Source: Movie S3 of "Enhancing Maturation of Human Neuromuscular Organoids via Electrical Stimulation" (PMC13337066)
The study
The authors grow three-dimensional neuromuscular organoids (NMOs), which contain spinal cord neurons and skeletal muscle, from human induced pluripotent stem cells. They apply electrical pulse stimulation at different ages and for different durations, and test what it does to the organoids' structure and function.

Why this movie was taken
It belongs to a set filming how organoids of different ages respond to pulses. These are day 30 NMOs, the age at which early-stage training begins. Two organoids are in view in a single panel, one at the left and one at the lower right. The printed label gives the pulses as 1 Hz, 10 V, 10 ms; it is absent from the first frame and present in the last, so the movie seems to include a period without the pulse label. The cell line is not stated for this movie (probably WTC-11 with GFP-tagged titin). The view is a transmitted or reflected light colour image, and no fluorescent marker is described. Scale bar 1 mm. Frame interval and duration are not stated; many frames are repeats.

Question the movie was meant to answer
Do day 30 organoids move or change shape when electrical pulses are delivered, and if so, where and with what timing?

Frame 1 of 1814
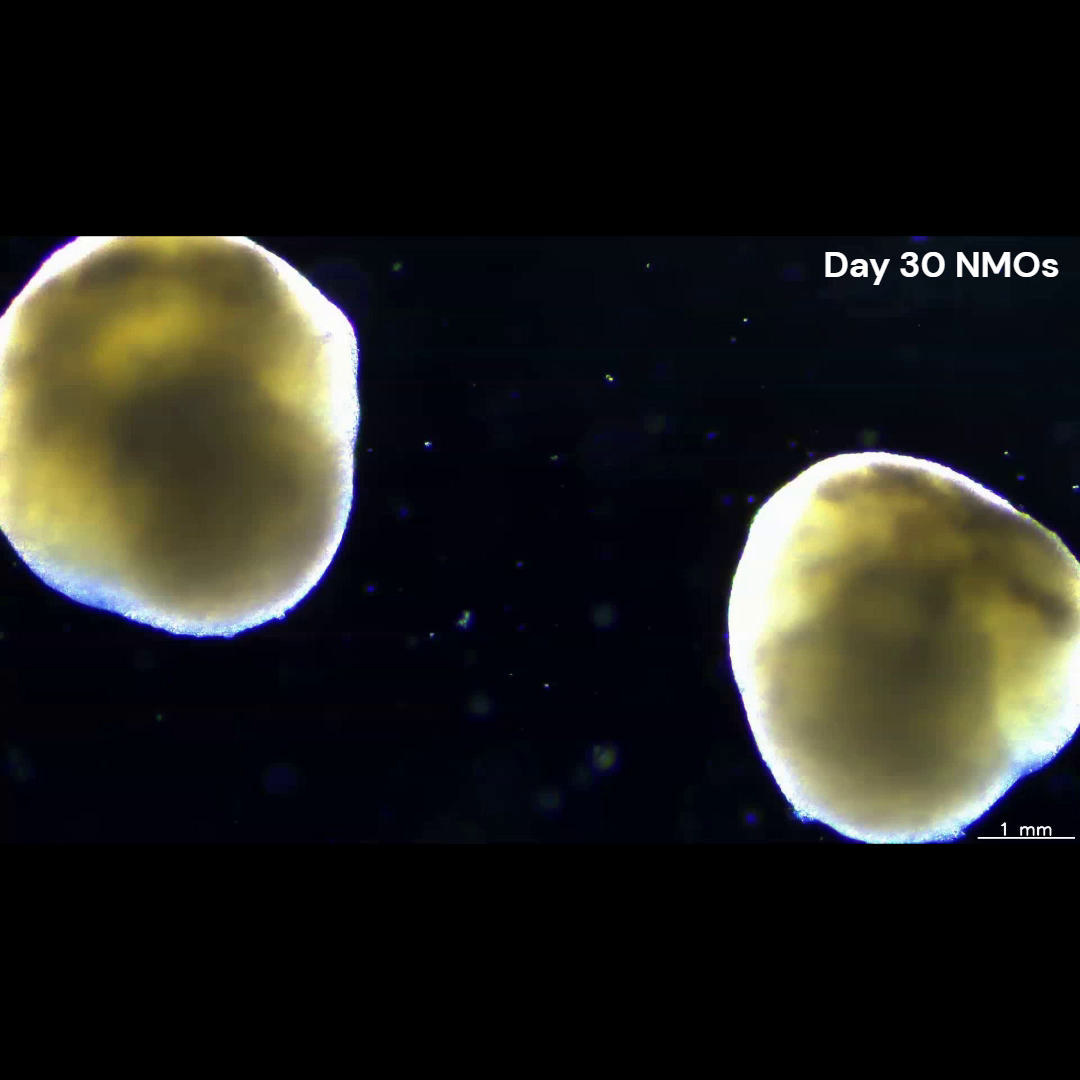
Each neuromuscular organoid is a self-organised tissue of human spinal cord neurons and skeletal muscle, both derived in this system from neuromesodermal-type progenitors. When the circuit works, motor neurons fire, release acetylcholine at neuromuscular junctions and depolarise the muscle fibres; calcium released from the sarcoplasmic reticulum then lets myosin pull on actin, and the fibres shorten. A 10 ms field pulse could enter this chain at two points, by exciting motor axons or by depolarising muscle membrane directly, so movement alone would not show that junctions work. Visible shortening also needs aligned, fused fibres with sarcomeres, coupled to enough tissue to deform it. At day 30 that machinery is probably still immature, with many myoblasts and thin myotubes, which is what the pulses will test.

For now the organoids are in their unstimulated state, with no pulse label shown. Both are compact, roughly 3.5–4 mm across, with smooth, continuous borders and no sign of breaking up. Their centres are too thick to pass much light, while the thinner rim scatters it brightly. The patchy density inside suggests regional differences, but without a marker neural and muscle territories cannot be assigned. A single frame cannot show whether either organoid twitches spontaneously; these outlines are the resting reference.

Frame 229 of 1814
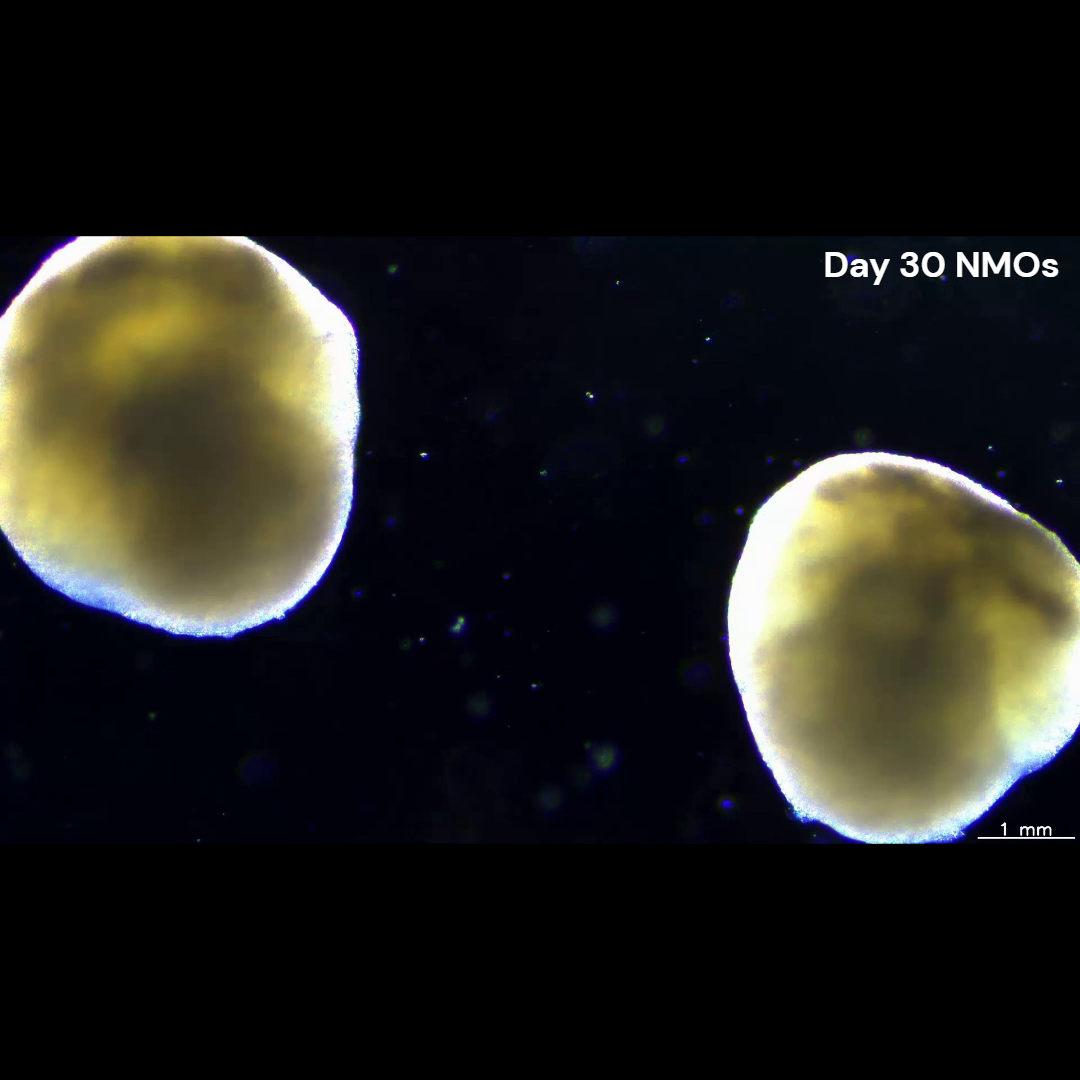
Both organoids stay mechanically quiet while still unstimulated, as no pulse label has appeared. Their borders, rim thickness and internal dense patches hold the same position and shape throughout. Particles in the medium drift slightly while the tissue does not, so the fluid is moving a little but is not carrying the organoids. Later bulk drift would therefore need to be separated from true shortening.

There is thus no sign of sustained or slow spontaneous contraction at this age. Either motor neurons are not yet driving the muscle in coordinated bursts, or the myotubes are too sparse, poorly aligned or poor in sarcomeres to deform millimetres of tissue; quiet tissue cannot tell these apart. A brief twitch between the sampled frames, or one too small or deep to shift the outline, could also be missed. This stillness is a useful baseline: movement locked to 1 Hz pulses would stand out against it.

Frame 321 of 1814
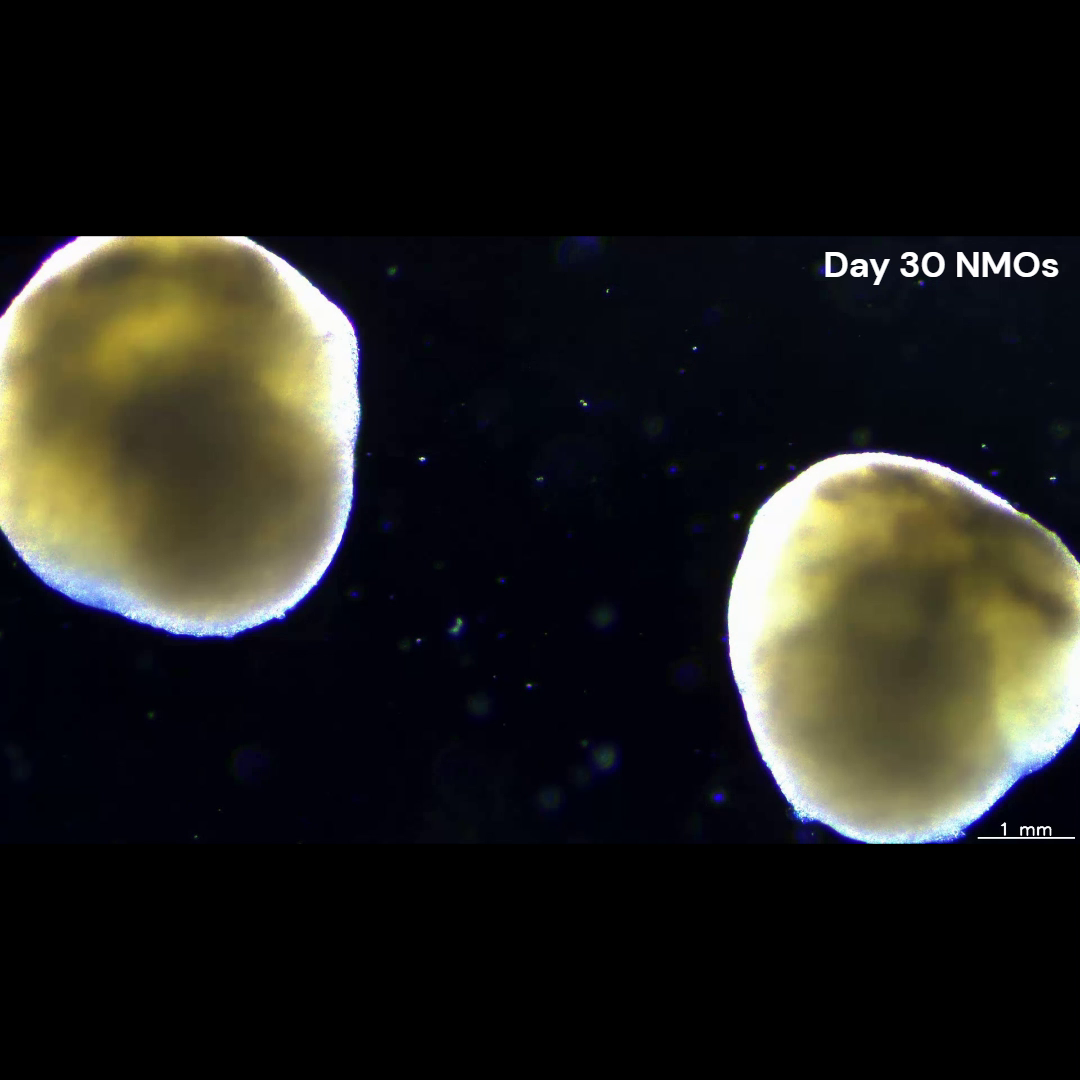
Both organoids remain mechanically quiet without pulses. Their borders, rims and internal dense patches keep the same shape and position at every sampled moment, while particles in the medium keep creeping slowly past them. No part of either tissue pulls inward or bulges, so no group of fibres is generating enough force to deform its surroundings in any way seen here.

This extends the resting baseline and makes slow, sustained shortening less likely, though brief twitches could still fall between samples. The quiet fits the age: in other human neuromuscular organoid work, spontaneous contractions are typically reported after day 30, as myotubes mature and motor axons form working junctions. Here, the missing step could still be neural drive, transmission or the contractile apparatus. Pulses that depolarise muscle directly could bypass the first two, so a response to them would point toward muscle that can contract but lacks drive.

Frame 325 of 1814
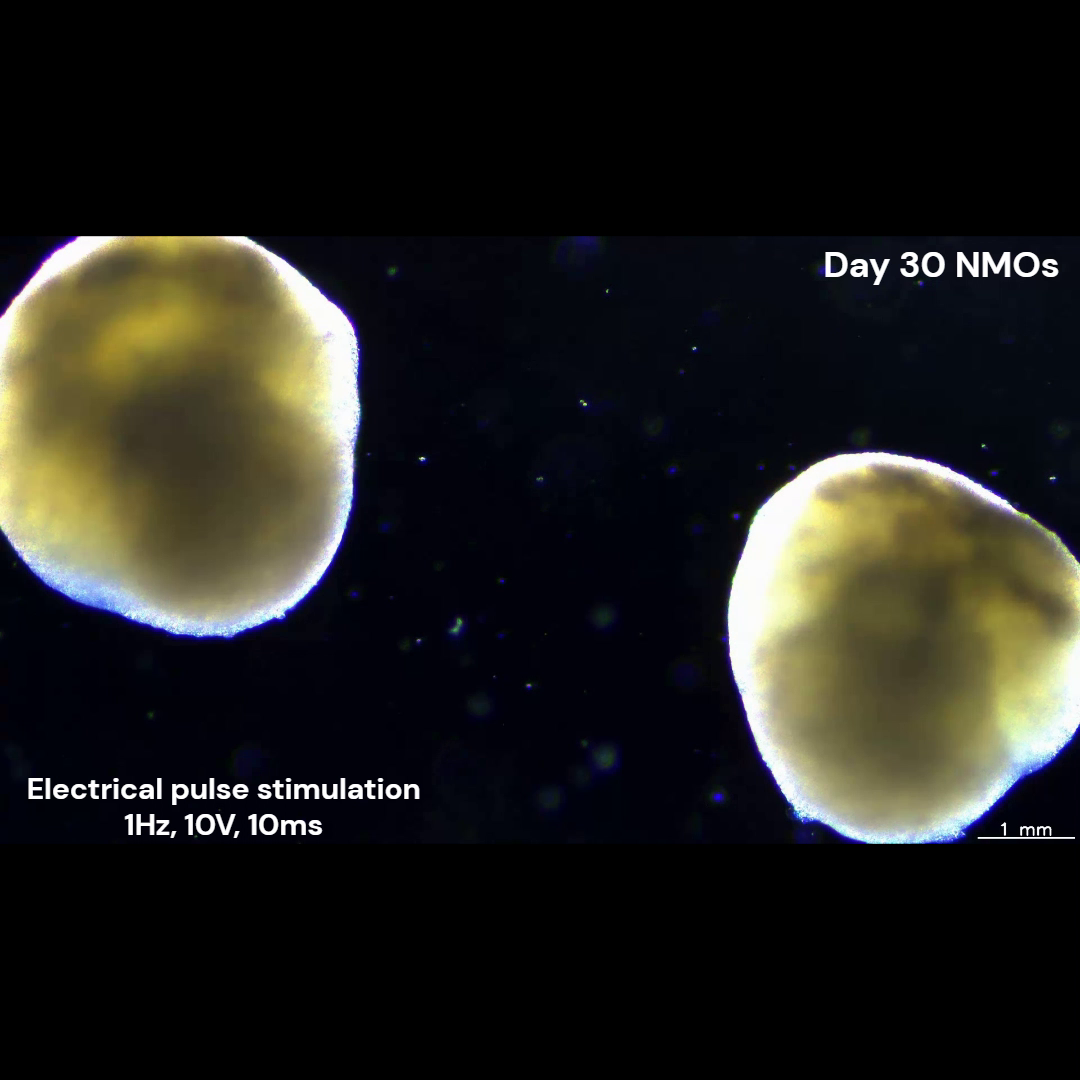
The organoids have now entered the stimulation period, with the label giving 1 Hz, 10 V, 10 ms pulses, but neither tissue has visibly responded. The border of the left organoid, down to a small surface bump on its lower rim, keeps its shape and position, and the second organoid is equally still.

This does not yet show that the muscle is unresponsive. Only four frames separate these moments, probably a fraction of a second, so the first pulse may not have arrived or its twitch may have been missed. At one pulse per second, even slow, immature myotubes would probably have time to pump calcium back into the sarcoplasmic reticulum and relax, so a working response should appear as separate twitches, not a fused, sustained contraction. The voltage alone does not give the field reaching the cells, because the electrode spacing is not stated.

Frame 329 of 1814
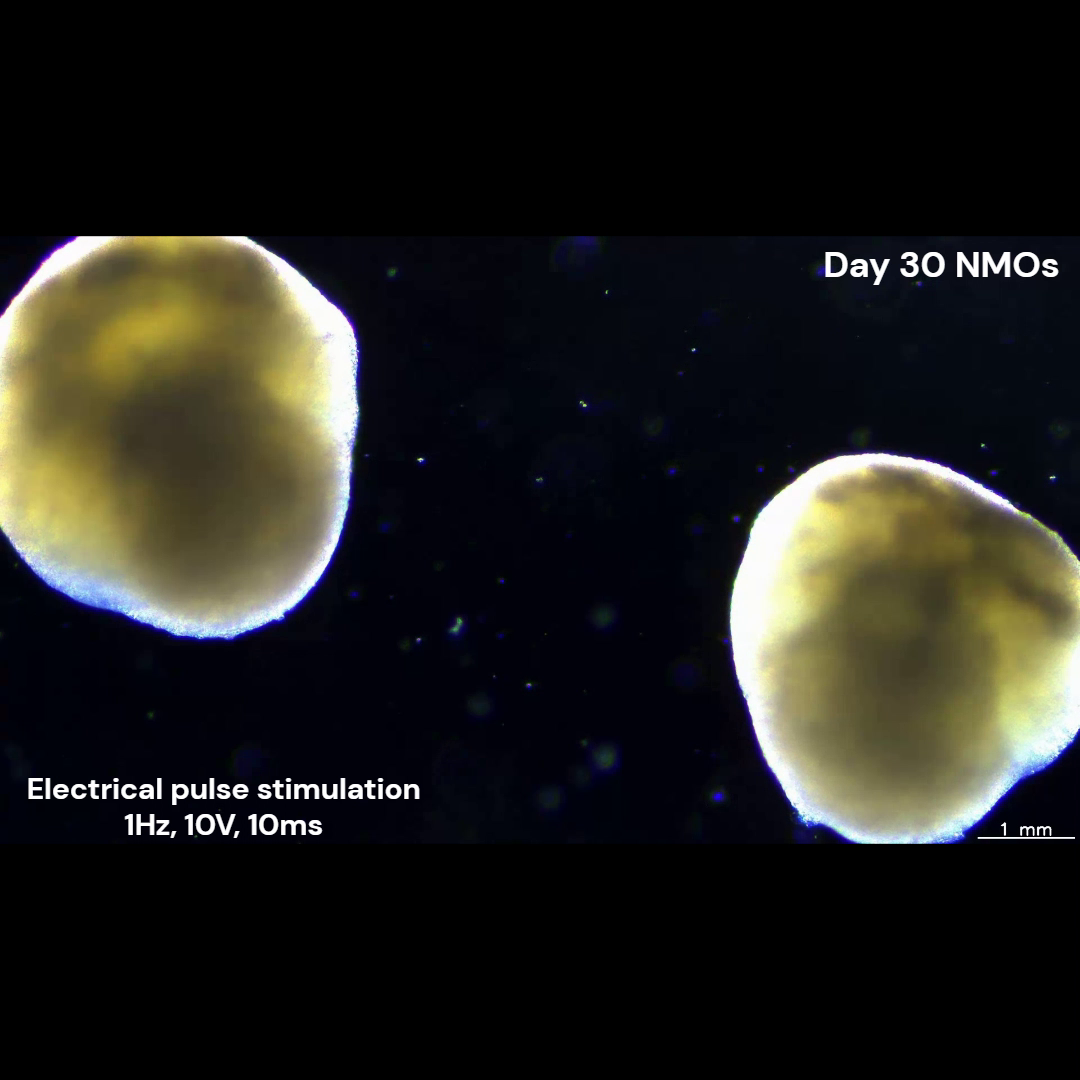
Both organoids begin to move within four frames, probably the first visible muscle response to a pulse. Their facing borders draw apart, the left organoid's by about 30 µm and the second organoid's by about 40 µm. The left organoid also changes shape: its lower pole pushes outward by about 15 µm as its inner flank retreats. Tissue keeps its volume over such a short time, so fibres shortening across one axis would push it out along another. The second organoid's outline instead moves mostly as one piece away from its neighbour, so its own fibres may be pulling on a part hidden outside the view, or it may be carried passively.

Particles between the organoids move by only about 10 µm, much less than the borders, and the two organoids move in opposite directions. That argues against camera drift or simple fluid flow.

If this is a twitch, some myotubes already couple depolarisation to calcium release and myosin force, despite the earlier quiet. It would not show whether motor axons or muscle membrane were excited. Relaxation and repetition at 1 Hz are needed to confirm it.

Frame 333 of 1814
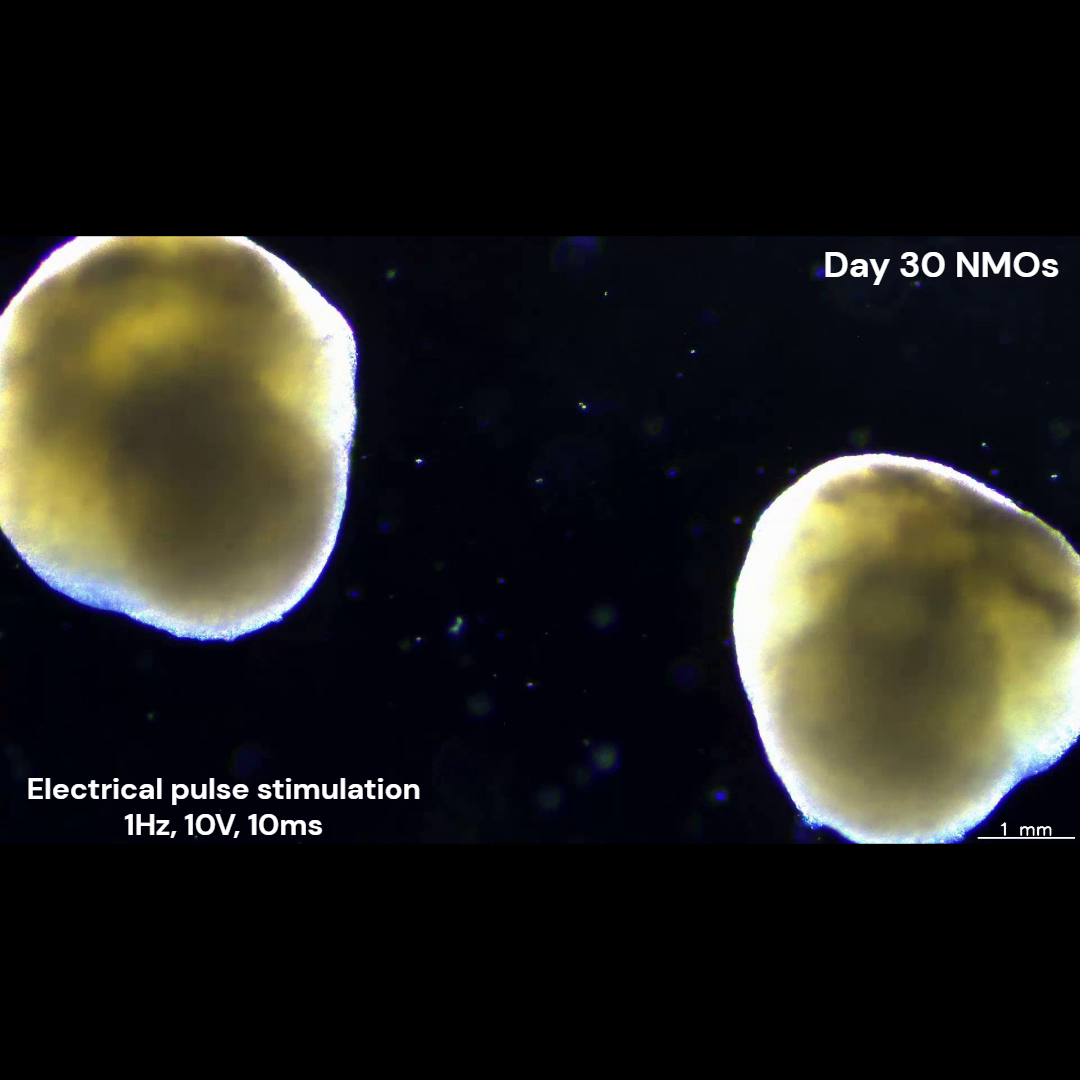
The probable contraction is still developing in both organoids, with no sign yet of relaxation. The second organoid's inner flank moves a further 40 µm or so away from its neighbour, and its upper outer shoulder pushes outward. This is therefore mainly a shift of the organoid as a whole, with some change of shape, and not a narrowing. Fibres shortening in the part hidden outside the view could drag it, but passive movement remains possible. The left organoid continues as strongly as before: its inner flank retreats about another 30 µm and its lower pole extends by about 20 µm, which a rigid slide cannot produce and which fits fibres shortening across the tissue.

Nearby particles move only 10–20 µm, less than the tissue, mostly down into the widening gap. Retreating borders would draw fluid in this way, so the tissue is probably moving the fluid.

Movement starting in both organoids at nearly the same time points to a shared trigger, probably the pulse. The gradual build-up probably reflects calcium-driven crossbridge force stretching soft, poorly aligned tissue. Return to the resting outline, then repetition, remains the key test.

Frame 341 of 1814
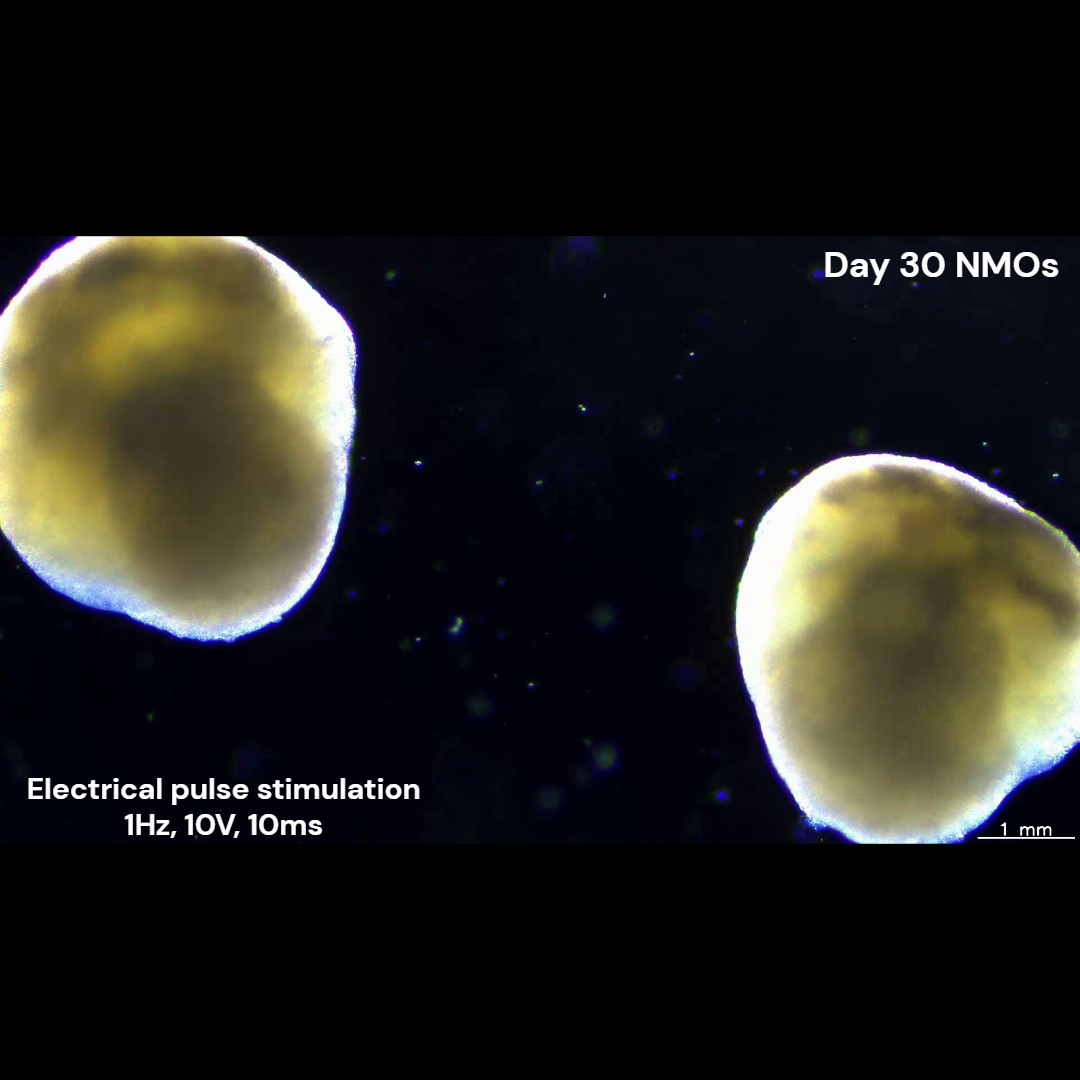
Both organoids approach peak displacement, as if active force has come into balance with the elastic resistance of the tissue. The second organoid's inner flank moves outward from the gap by another 30 µm, mostly early in the interval, and then nearly stops about 110 µm from rest. Its internal dense band has shifted about as far, so most of this organoid is moving as a body. The left organoid has almost stopped, with its inner flank about 70 µm inside its resting position and its lower pole pushed out by about 40 µm, while its lower left border has hardly moved. That is a true change of shape. If this is a twitch, calcium is still bound to troponin and relaxation has not begun.

The build-up takes roughly 12 to 16 frames in the second organoid and is quicker in the left one. This could reflect how much muscle each contains, how it is aligned, or how much tissue it has to drag. Nearby particles follow by lesser amounts, so the tissue is probably driving the fluid. No recoil is visible yet, so the contraction is still not confirmed.

